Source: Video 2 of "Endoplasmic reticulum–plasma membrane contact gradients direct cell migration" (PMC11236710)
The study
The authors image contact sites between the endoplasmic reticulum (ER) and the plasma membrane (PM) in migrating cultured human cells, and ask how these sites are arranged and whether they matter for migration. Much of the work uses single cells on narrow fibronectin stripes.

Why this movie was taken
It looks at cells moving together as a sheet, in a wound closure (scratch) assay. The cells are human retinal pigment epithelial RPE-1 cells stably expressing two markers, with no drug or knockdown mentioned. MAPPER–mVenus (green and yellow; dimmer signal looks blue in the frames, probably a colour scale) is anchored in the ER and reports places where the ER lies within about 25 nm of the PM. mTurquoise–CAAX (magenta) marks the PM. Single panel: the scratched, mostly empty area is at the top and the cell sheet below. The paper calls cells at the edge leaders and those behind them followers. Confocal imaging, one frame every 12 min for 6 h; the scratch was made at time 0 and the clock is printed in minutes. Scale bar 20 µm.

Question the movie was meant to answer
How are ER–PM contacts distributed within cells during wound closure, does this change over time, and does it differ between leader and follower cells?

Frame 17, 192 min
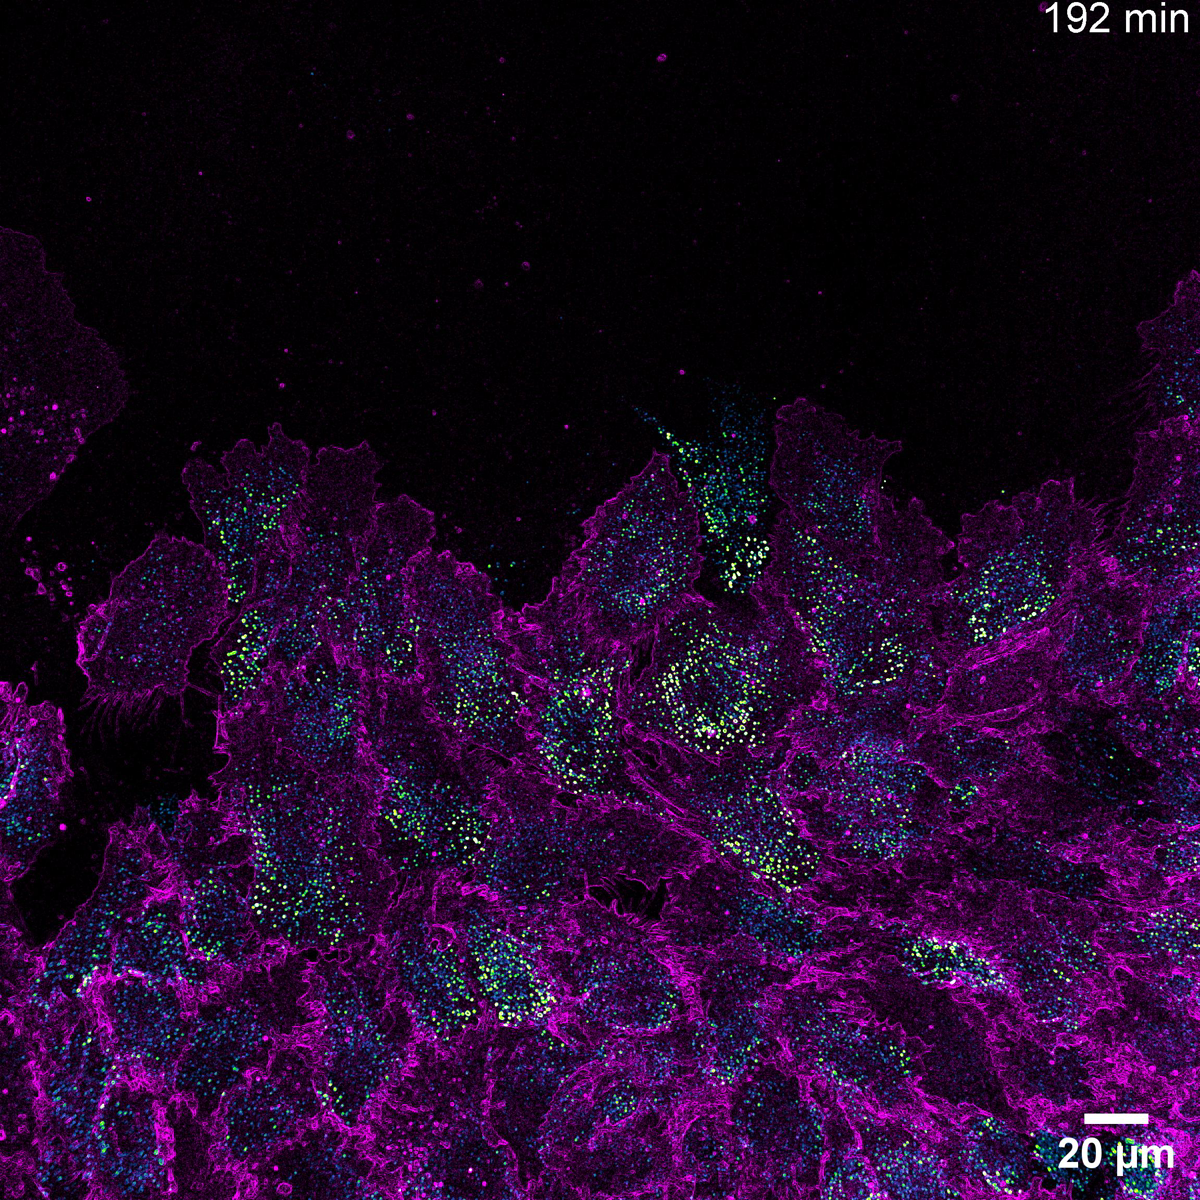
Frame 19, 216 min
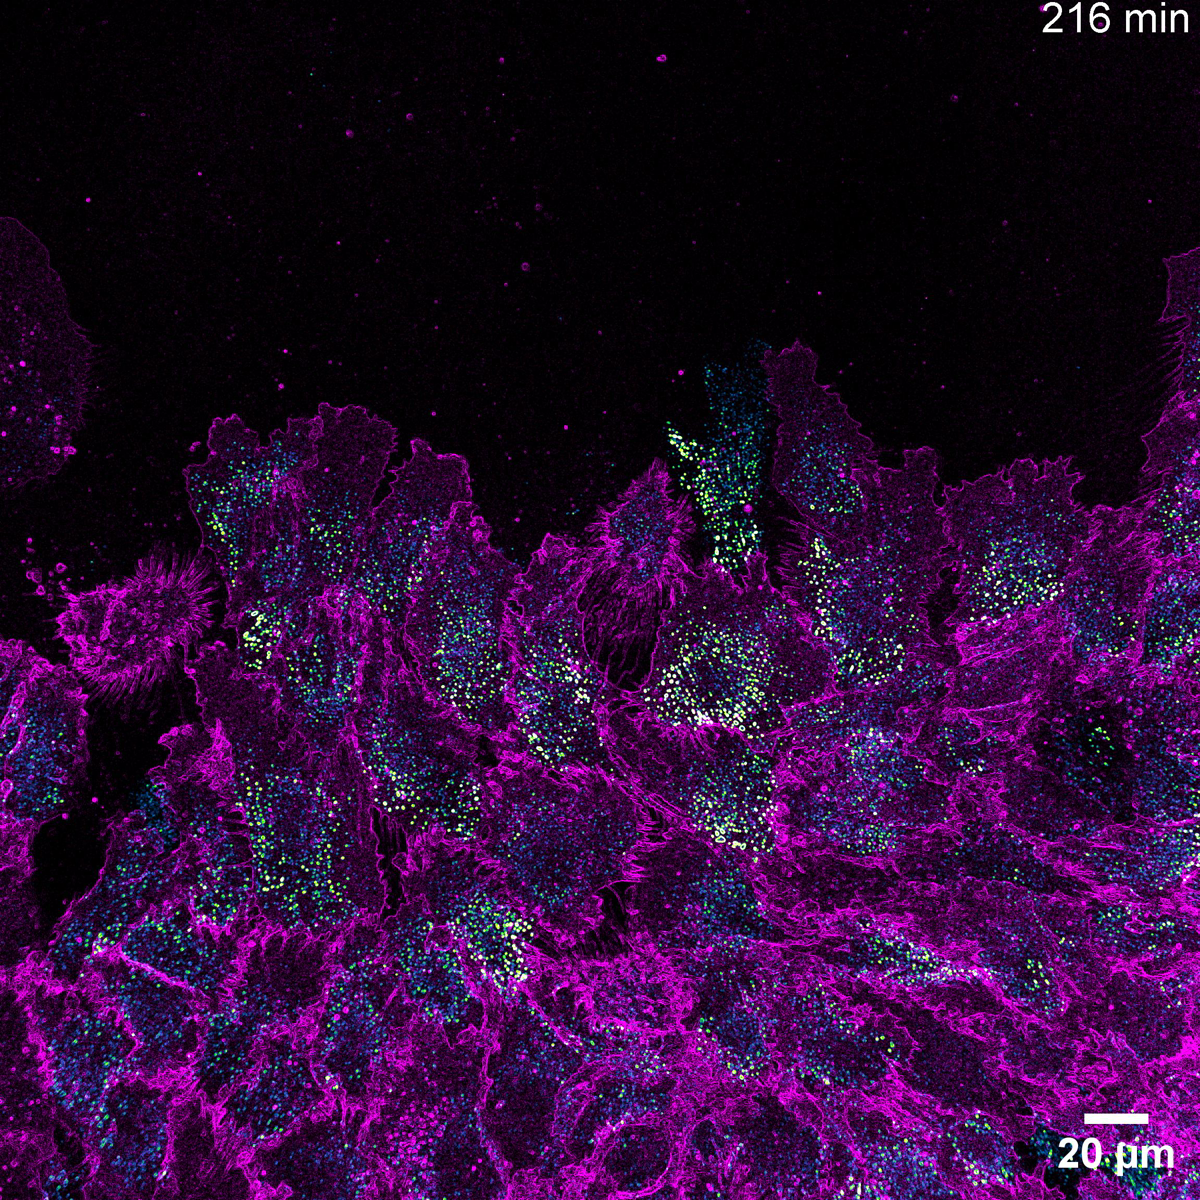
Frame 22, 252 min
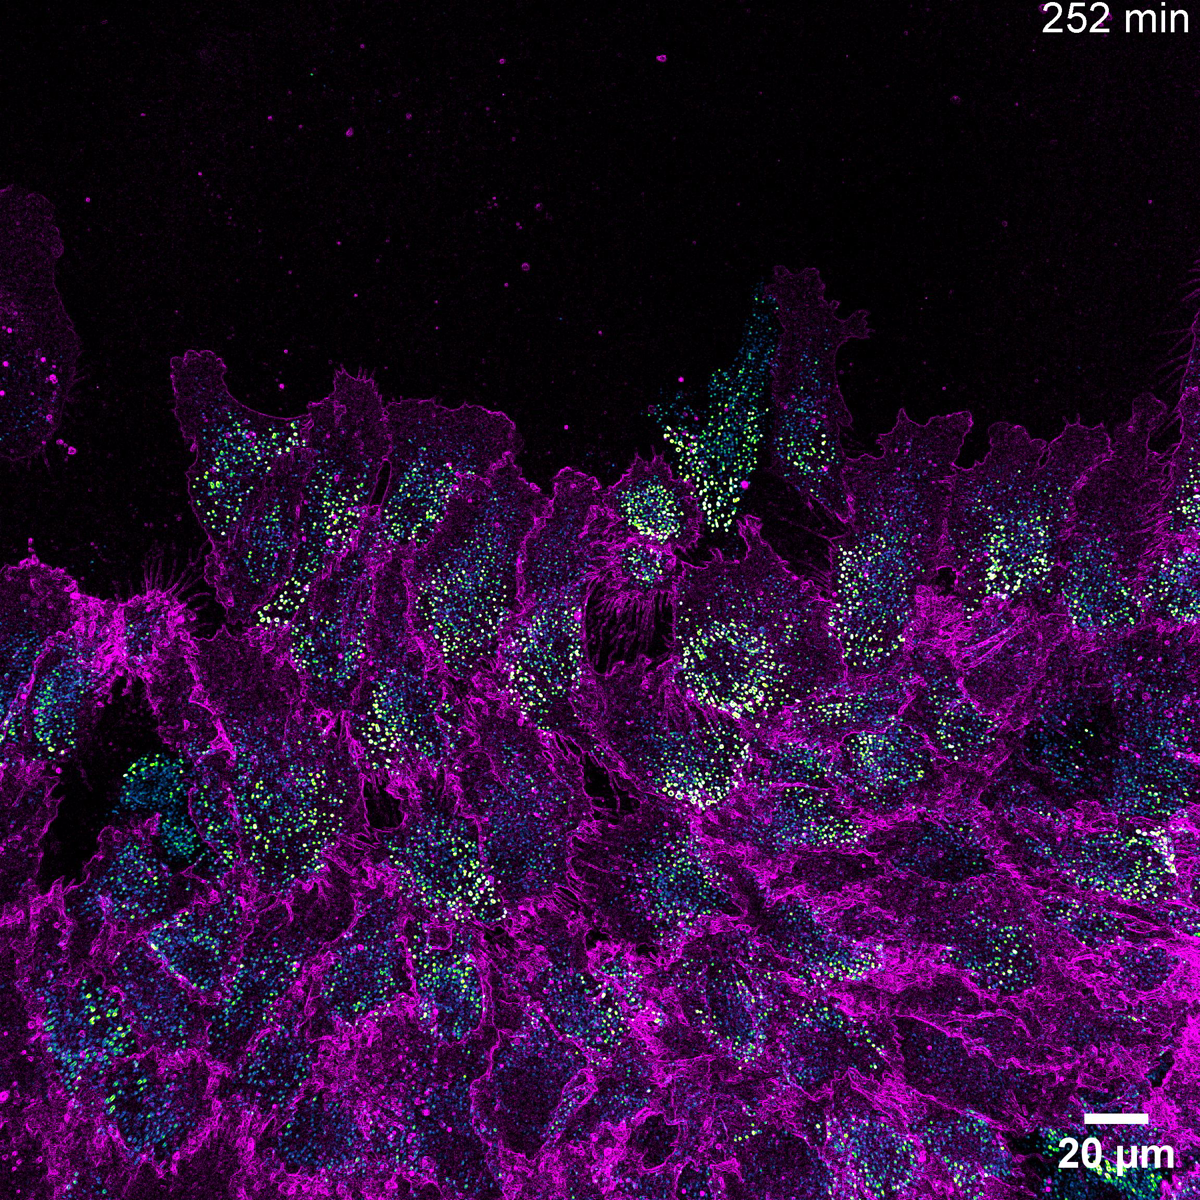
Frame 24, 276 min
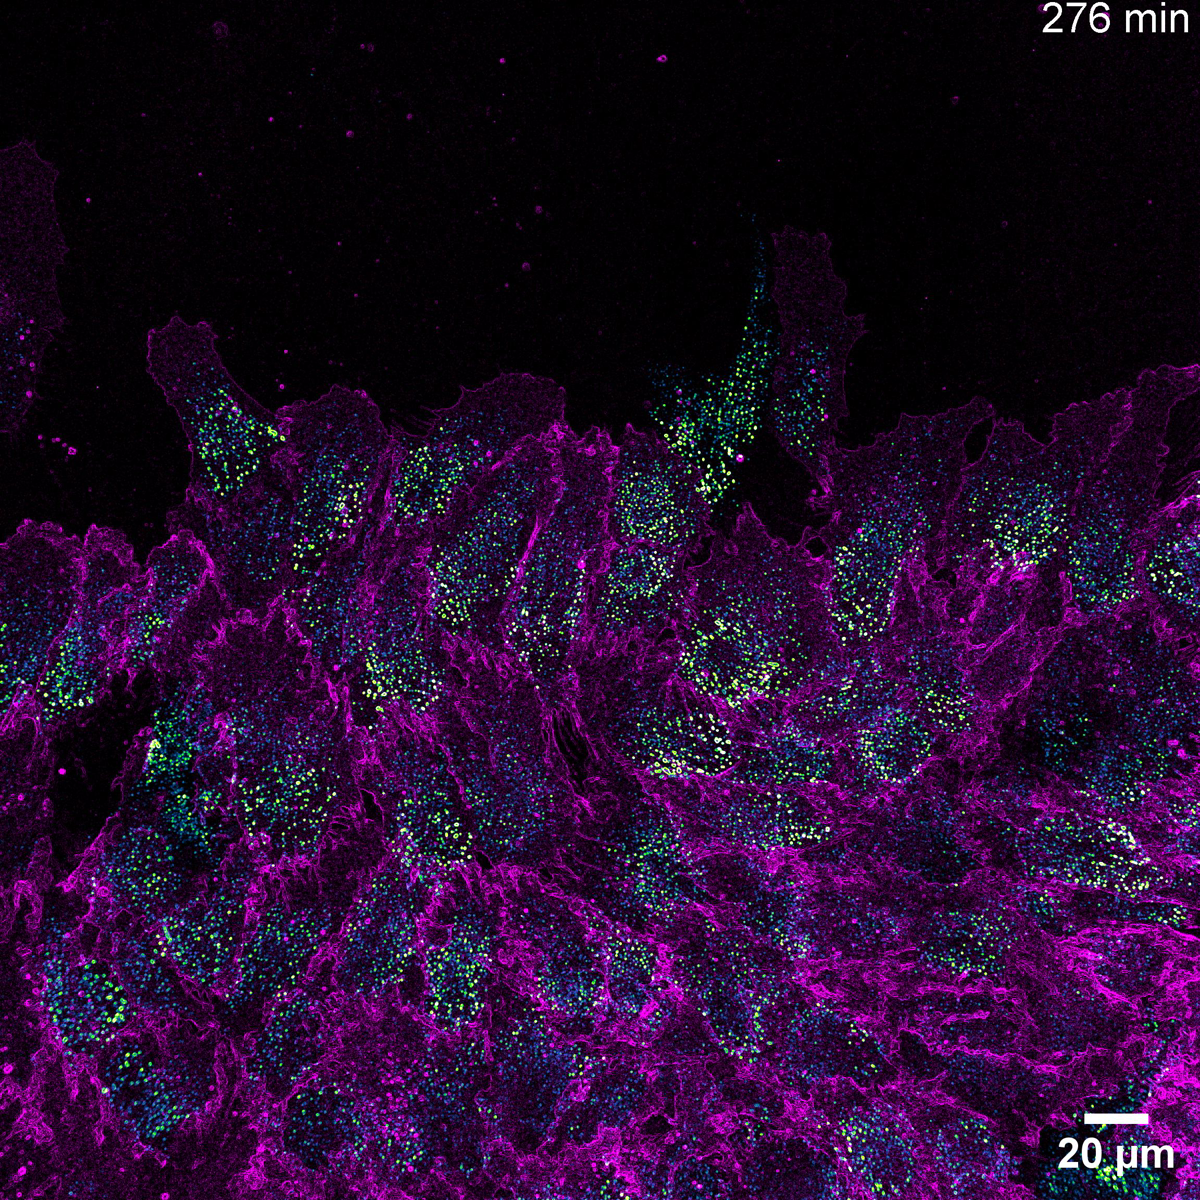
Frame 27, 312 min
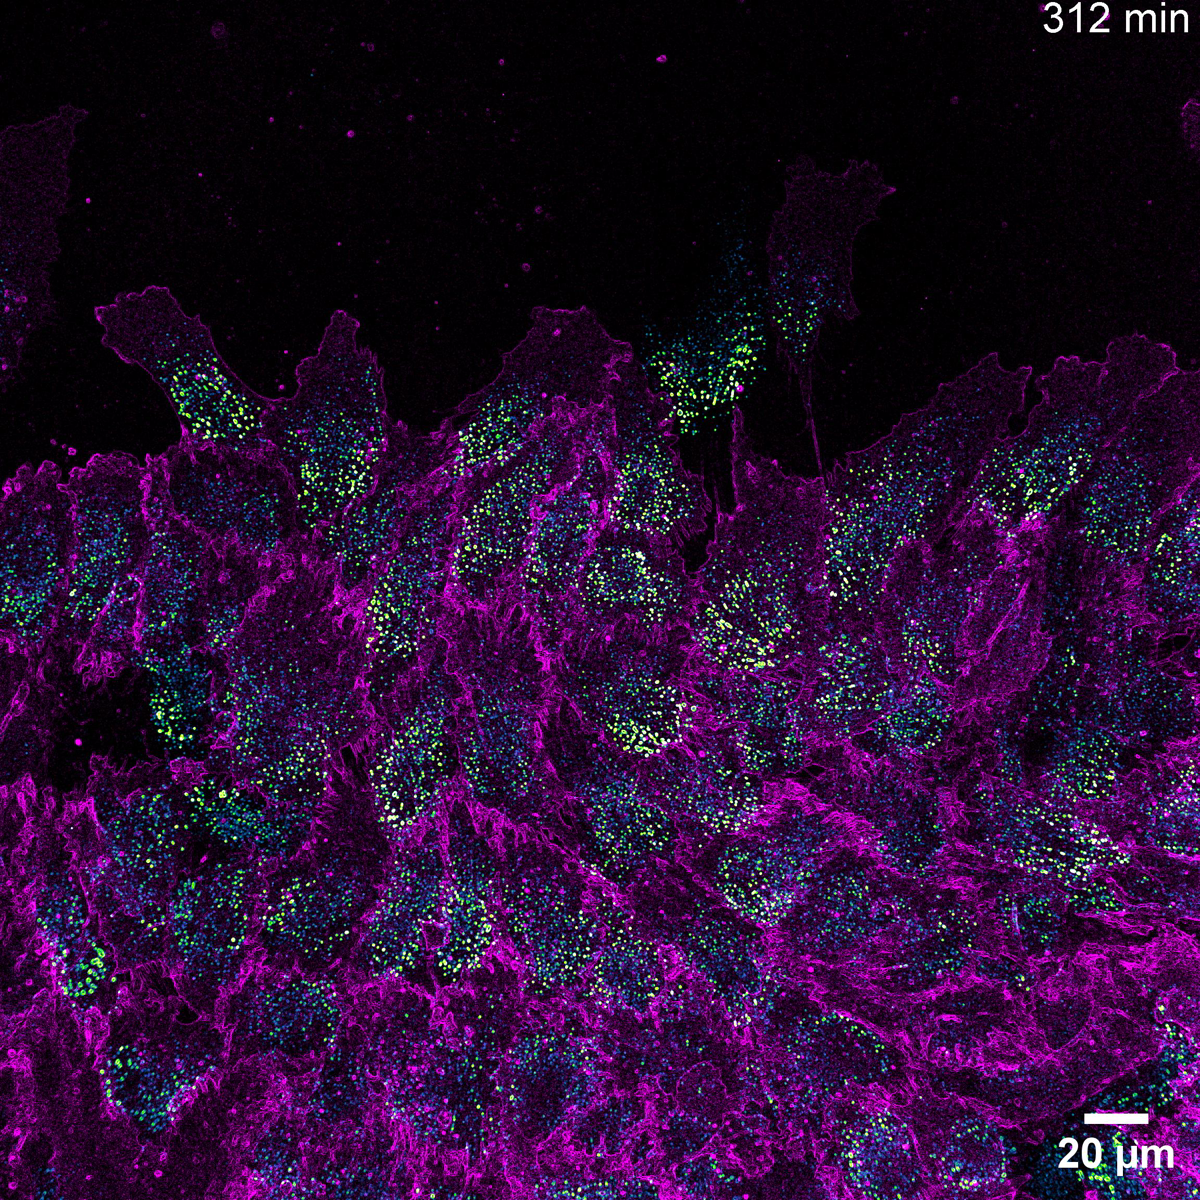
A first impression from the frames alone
The two narrow extensions that contain contacts are both later withdrawn. Seen: the side branch carries bright MAPPER puncta and then shortens; later the forward strand fills with puncta and is gone by about 300–312 min. Neighbouring broad lamellae stay nearly contact-free and keep advancing. Inference: entry of contacts may predict, or help cause, a switch from protrusion to retraction, which would make contacts an early sign of failing protrusions and not just a rear marker. The alternative is that narrow extensions both crowd ER and are unstable anyway. The cell's true margin is unseen because CAAX is almost absent.

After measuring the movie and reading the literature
Contact-filled extensions did not reliably end in withdrawal
One leader cell carries ER–membrane contact spots in two narrow extensions, but one shortened only briefly before growing out as a broad front and the other merged into an advancing front after its brightest spots fell back for a while, so these two events do not show that contacts foretell withdrawal.

Two limits come first. The membrane marker is at background in this leader, so its true margin cannot be followed, and the strand's brightest puncta do fall back, by about 22 µm between 300 and 312 min. Everything here rests on two extensions of one cell in one movie.

The first reader proposed that contacts entering narrow extensions herald their withdrawal. Contacts are present in 2 of 2 extensions. Neither extension was lost for good.

The side branch carries puncta from its outgrowth at 168–180 min. Its tip reaches 20.6 µm from a fixed anchor at 192 min, drops to 12.8 µm at 216 min, returns by 252 min, and the region then advances as a broad front to 36.5 µm at 312 min. The forward strand fills with puncta while lengthening about 43 µm between 228 and 300 min. With faint puncta included it then recedes about 8 µm by 324 min and moves on; with bright puncta only, the recession is larger and lasts until 348 min. By 360 min the front lies ahead of its 300 min position at every threshold. Meanwhile puncta multiply beside the strand and their median position shifts sideways: the body grew in around it. Whether the margin also briefly retracted, or contacts only dimmed, is not settled.

Does contact density at the rest of the edge foretell retraction? Mostly it reflects movement already past (partial rho −0.39). A weak future relation remains (−0.17, interval −0.32 to −0.03), and broad edge stretches retract more when contact-rich (17/98 against 3/99). In narrow stretches, the case that matters here, there is none: 1/19 contact-rich against 4/19 contact-poor. Advancing stretches switch to retraction equally often (9/103 against 12/104). These counts are not independent. In the reversal movie (one cell) the front pulls back before most MAPPER accumulates there, and in the collagen movie contact-poor lamellae also come and go.

My preferred account, an inference, is that substrate-fixed contacts populate extensions and the cell then spreads over them, as the paper describes for stripes. The causal idea itself is already published: forcing contacts into the front is followed by retraction and reversal. Fig. 1i and ED Fig. 2m,n, which show this experiment, report gradients only. The nearest outside work, PMC10917420, finds fixed front contacts and longer-lasting protrusions without VAPA.

Verdict: contacts in the extensions confirmed; lasting withdrawal in 0 of 2; the predictive reading is not supported, and its cause is untested.

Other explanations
1. Contact entry predicts or causes a switch to retraction. For: strand bright puncta fall back after filling; weak future correlation; broad contact-rich blocks retract more (17/98 vs 3/99); forced contacts cause retraction in the paper (Fig. 2b,c; Video 4). Against: both regions ended further forward; narrow blocks show no such effect (1/19 vs 4/19); switch rate in advancing blocks equal (9/103 vs 12/104). About 12% for these two events.
2. Narrow extensions crowd ER and are unstable anyway. For: both are narrow and contact-rich, and the branch fluctuates. Against: neither region was lost. Partly compatible with the favoured account; about 10% as the main explanation.
3. Retraction or stalling comes first and leaves stationary contacts near the edge. For: past movement is the stronger correlate; in Video 6 (1 cell) the lower end begins to pull back by about 24–36 min and MAPPER there rises mainly from 68 min, with a small bump at 36 min. Against: puncta were present during outgrowth here. About 5% for these two extensions, likelier for the sheet edge.
4. Display artefact: the strand seems gone in the stills partly because dim distal puncta are hidden. Contributes, but does not explain the drop in bright puncta. About 3% as the whole account.
5. Puncta of the CAAX-rich neighbour assigned to this cell at the shared border. Possible near x 770; small effect.

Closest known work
Nearest: PMC11236710 (source; passages and figures opened). Same: contacts forced into a front cause retraction; natural contacts are back-weighted and stationary. Different: induced whole-front contacts, no timing of single natural protrusions.
PMC10917420 (passages opened): MAPPER foci at the front of leader Caco-2 cells include a ventral substrate-fixed pool; without VAPA, foci are less stable and protrusions last longer. Same marker and leader cells; no timing of contact entry per protrusion in the passages read.
PMC3632088 (passages opened): STIM1-marked junctions form suddenly near the leading edge of migrating cancer cells, and slide or dissolve during tail withdrawal. Different marker, store depletion and cells.
PMC12527913 (passages opened): fewer ER–PM contacts at convex wound edges, more at concave ones. Spatial, not temporal.
PMC8942371 (abstract only): Rac1/RhoA and protrusion lifetime, no contacts.
Left as new: only a weak, unexplained contact-to-later-slowing correlation in one movie; nothing from the two extensions.

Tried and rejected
Tests the claim needs: (a) does the extension withdraw: run, branch transient, strand threshold-dependent, no lasting loss; (b) do contacts arrive before retraction begins: run, yes in 2 of 2, but they are also there during growth, so this does not discriminate; (c) width-matched comparison: now run on edge blocks, against the claim for narrow ones, for it in broad ones; not run on individually tracked protrusions, too few; (d) local ER–PM recruitment in an advancing lamella of a sheet: cannot be run; the paper's single-cell version exists; (e) the cell's true margin: cannot be run, CAAX at background (later frames likely contaminated by neighbours).
Dropped: density-threshold front, noisy; summed-channel outline, rough. Edge outline misses some isolated leaders. Video 6 body bounds fail at 64 min, so only the trend is used. Video 3 stills: contact-poor broad protrusions also come and go. Raw edge correlations before adjustment also favoured some future effect: 10 µm depth, rho −0.24, −0.23, −0.21 at +12, +24, +36 min, retracting fraction 0.08 vs 0.18.

